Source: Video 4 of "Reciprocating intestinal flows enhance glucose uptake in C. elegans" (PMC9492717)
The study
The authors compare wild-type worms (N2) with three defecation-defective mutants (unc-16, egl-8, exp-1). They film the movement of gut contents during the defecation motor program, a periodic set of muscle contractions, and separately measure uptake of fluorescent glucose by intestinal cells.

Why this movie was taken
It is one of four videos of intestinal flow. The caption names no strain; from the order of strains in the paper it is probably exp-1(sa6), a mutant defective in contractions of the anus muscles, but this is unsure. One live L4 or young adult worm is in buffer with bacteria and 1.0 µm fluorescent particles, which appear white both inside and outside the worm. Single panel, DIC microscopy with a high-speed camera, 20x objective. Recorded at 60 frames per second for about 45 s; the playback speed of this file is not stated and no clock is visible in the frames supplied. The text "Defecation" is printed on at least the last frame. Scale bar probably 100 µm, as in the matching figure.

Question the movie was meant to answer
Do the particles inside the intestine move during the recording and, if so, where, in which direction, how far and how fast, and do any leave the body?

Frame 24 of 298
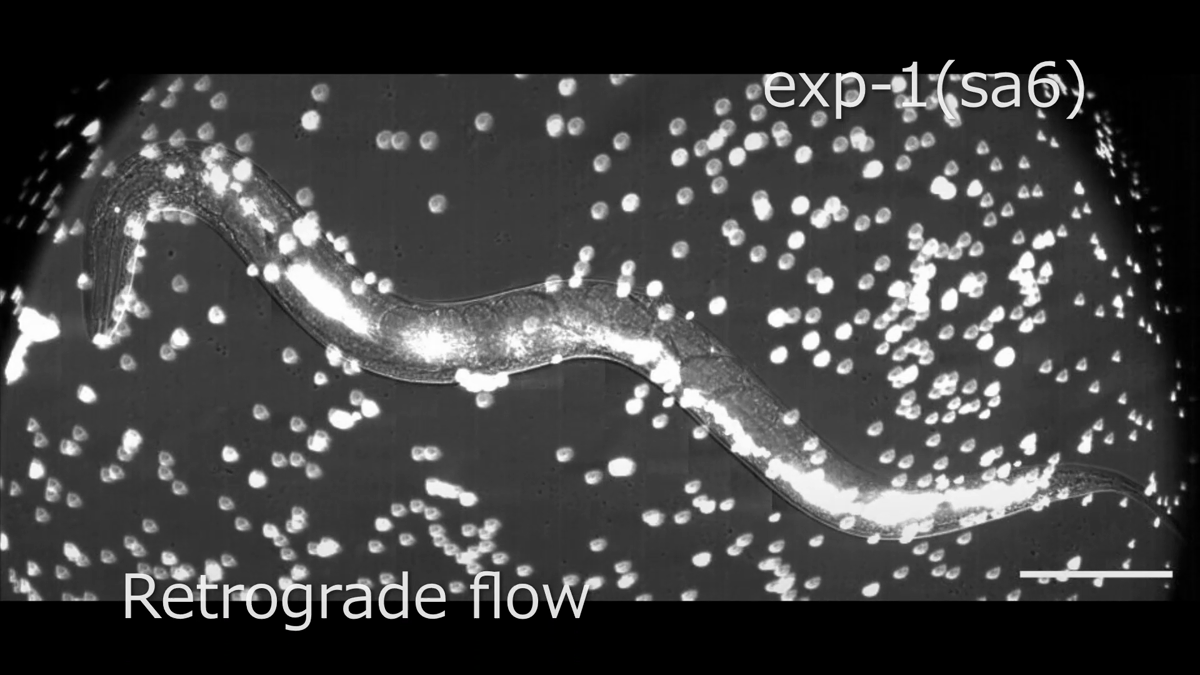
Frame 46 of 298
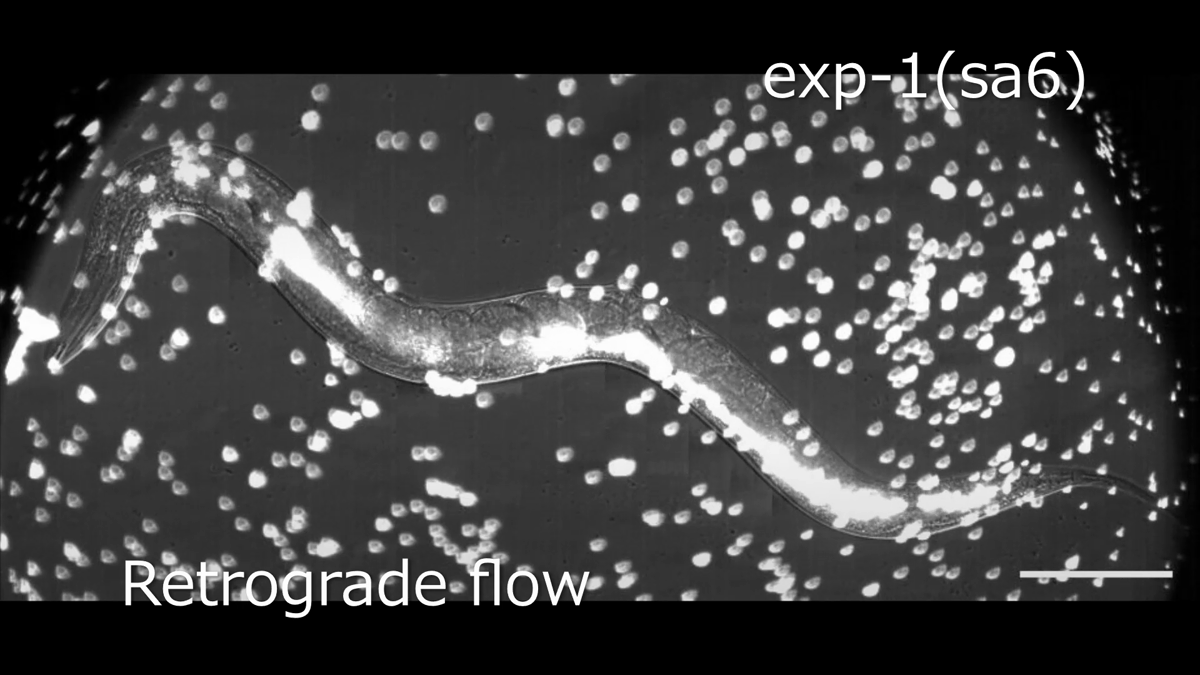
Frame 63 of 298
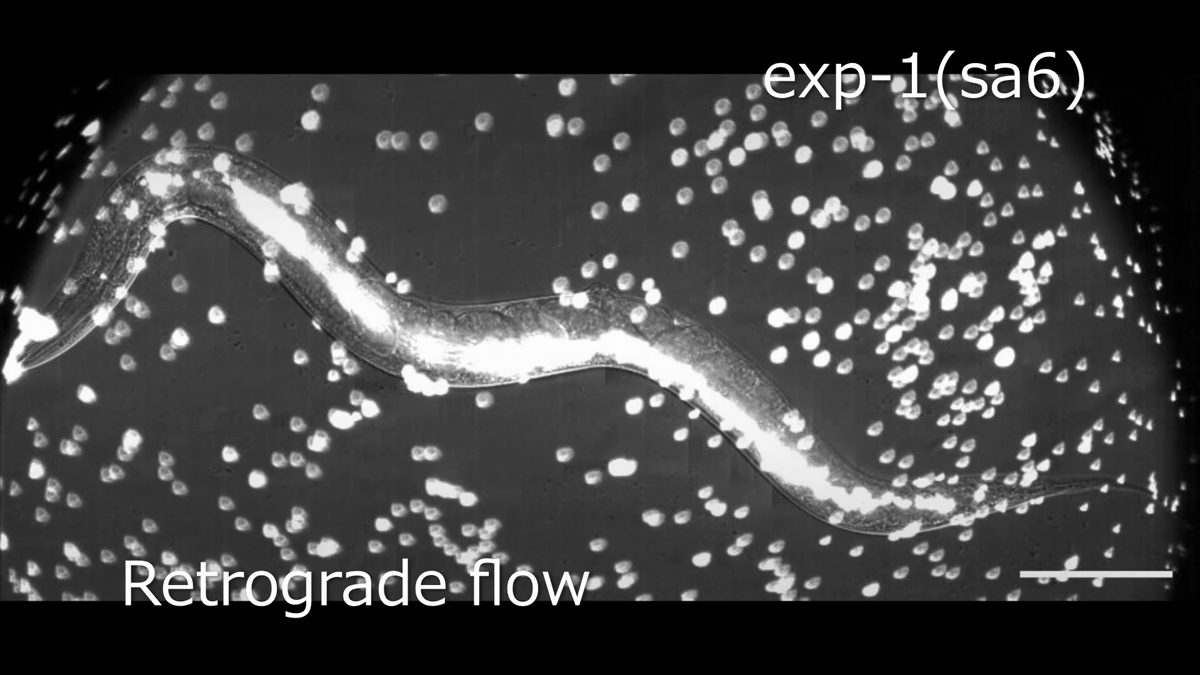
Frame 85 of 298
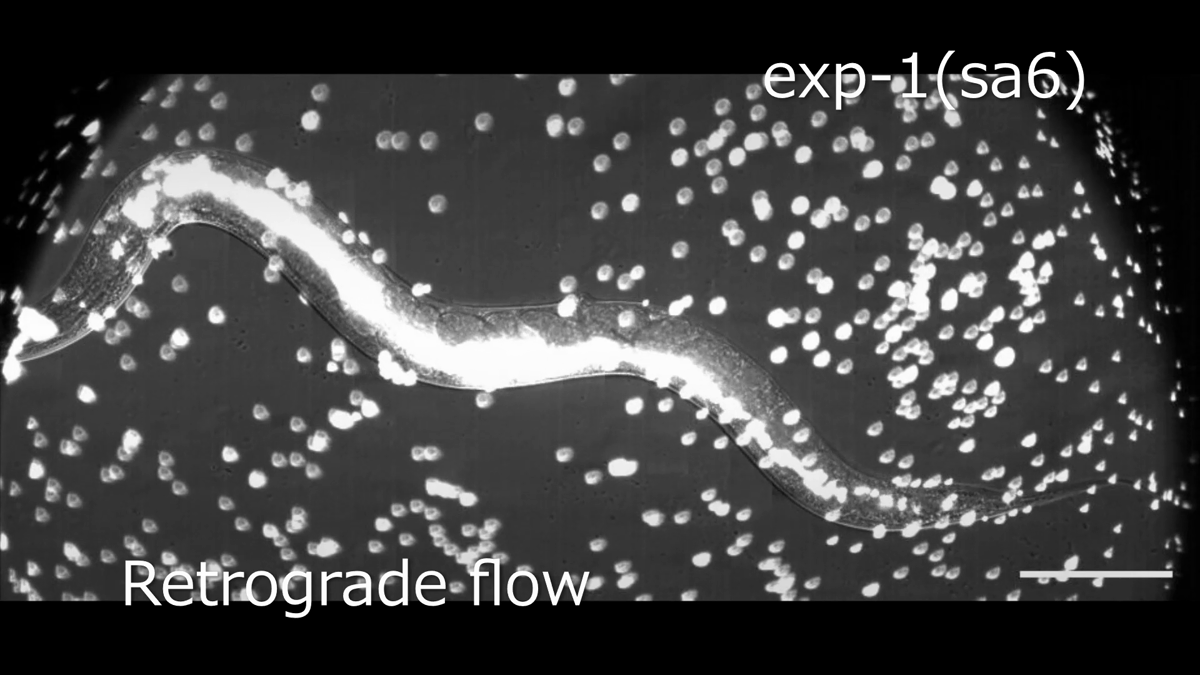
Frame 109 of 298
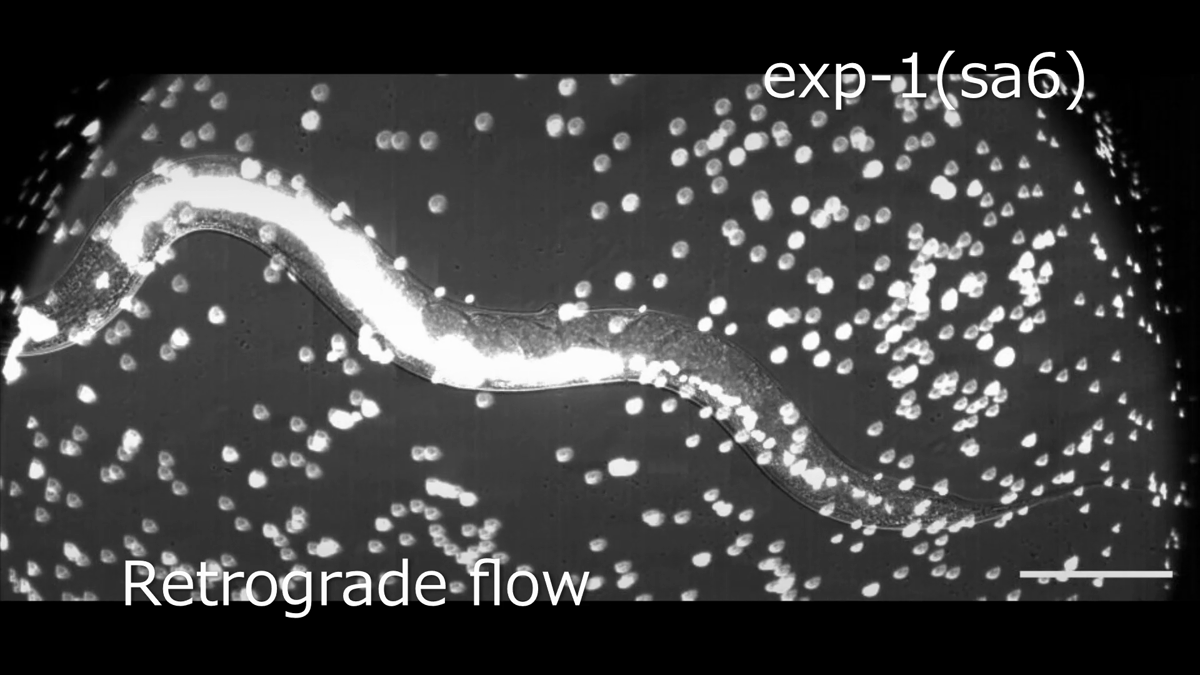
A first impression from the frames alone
Headward flow moves most of the posterior load into the anterior gut with no obvious discrete posterior contraction. The packed posterior column thins to scattered particles while the anterior gut fills to an abrupt front behind the pharynx, and slugs outrun cuticle-bound particles. In the known program a brief posterior body contraction pushes contents forward. Here the displacement is prolonged (over a third of the clip), rises and fades smoothly, and accompanies little measured shortening (no more than about 5% from mid-body to tail base). Candidate drivers are a weak tonic squeeze against a shut anus, slow contraction hidden in locomotion, or playback that stretches an ordinary contraction.

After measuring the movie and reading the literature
Ordinary tail squeeze pushes worm gut contents forward
In the one mutant worm filmed, the gut contents do rush headward, but tracking the tissue shows the tail end shortening by about a fifth to a third over about 1.6 seconds, which fits the usual rear-body contraction of worm defecation.

What could not be tested comes first. Body length was not measured in the egl-8 movie, the strain in which the rear contraction should be weak, nor in unc-16; muscle activity was not recorded; and there is one exp-1 worm and one event.

During defecation a C. elegans worm first contracts its rear body muscles, pushing gut contents headward, then contracts the front, then opens the anus. The first reader saw the headward push but no rear contraction, and asked whether another force was at work.

The push is real. While focus is steady (frames 1-119) the filled fraction of the rear body falls from 0.51 to 0.20, and that of the front rises from 0.28 to 0.60. Slugs of particles outrun the tissue.

The shortening is also there. The worm is crawling, so every part of it moves headward and shortening is hard to see by eye. I straightened the body and followed tissue texture, because many beads beside the cuticle are not attached to it. From about frame 14 the tail moves almost twice as fast as the mid-body; the difference fades by frames 110-130. The last 130 um measured shortens by 25%, and mid-body to tail base by 12.8%. Because midlines were drawn by hand, I shifted them at random: the rear segment shortened by 19-29% in 6 of 6 runs that kept track of it, one further run lost it, and the segment in front changed by -5% to +1%. In wild type the same kind of measurement gives 13% in the rear and 2% elsewhere within about 0.6 s, before the stage moves.

Some results sit less neatly. The front load dips before it rises, and fills about 0.6 s after shortening begins; part of the mid-body shortens by 4.8% and recovers. These leave room for a secondary contribution from the gut wall or from bending.

The duration is not strange. The camera ran at 60 fps, the figure of this animal puts expulsion at 4.70 s, and the file's 298 frames end just after it. Shortening lasts about 1.6 s and flow about 2 s. The N2 and unc-16 files are slowed about threefold, so frame counts must not be compared.

The paper says that rear contraction drives the retrograde flow, reports exp-1 flow as like wild type, and plots its slower speed. Others have measured this contraction. What is left as new is a length trace of one animal. That the shortening drives the flow is inferred from timing, place and the known program; a slower contraction in exp-1 has little support.

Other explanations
(1) Weak tonic squeeze against a shut anus: against, the tail-to-mid speed difference steps up within about 8 frames and later ends. An added gut-wall or tonic component is not excluded. About 4%.
(2) Contraction hidden in locomotion: right as the reason it was missed, and compatible with the best explanation. The worm crawls headward at about 1 px/frame, so only the speed difference shows the contraction.
(3) Slow playback stretching a normal contraction: not in this file, which has no regular repeated frames and runs near 60 frames per real second. The N2 and unc-16 files repeat frames about threefold, so frame counts cannot be compared across movies.
(4) Focus change faking the flow: against for frames 1-119; a focus shift begins near frame 120.
(5) Locomotion alone moving the contents: against, the contents outrun the tissue. About 3%.

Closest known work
Nearest: PMC9492717 (opened), same animal and flow, contraction named as cause; it does not measure shortening. PMC4657007 (opened in passages): 4-6% body-length changes at pBoc/aBoc, many cycles; no lumen flow. PMC9120479 (opened in passages): front and rear halves measured separately, strong rear contractions detected in all cycles; images calcium, not contents. PMC9374441 (opened in passages): proton release from the intestine triggers pBoc. Left as new: only a segmental shortening trace for one exp-1 animal, which shows the textbook mechanism.

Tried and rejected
Bead tracking alone: many beads at the body edge stay still or drift tailward and are not bound to the cuticle, so they are poor length markers; this may explain the first reader's low figure (inference). Lower-edge correlation near s=450-550 was contaminated by static beads. Lower-side forward tail paths failed after frame 40; tail paths used are from the upper side or seeded backward. The front segment could not be tracked back in a check, and one run with 8 px shifts lost the rear segment. N2 after frame 105 was not used because the stage moves. The egl-8 movie (its label reads egl-47(sa47)) shows headward flow, but its body length was not measured: the stage moves often and the tail leaves the field.

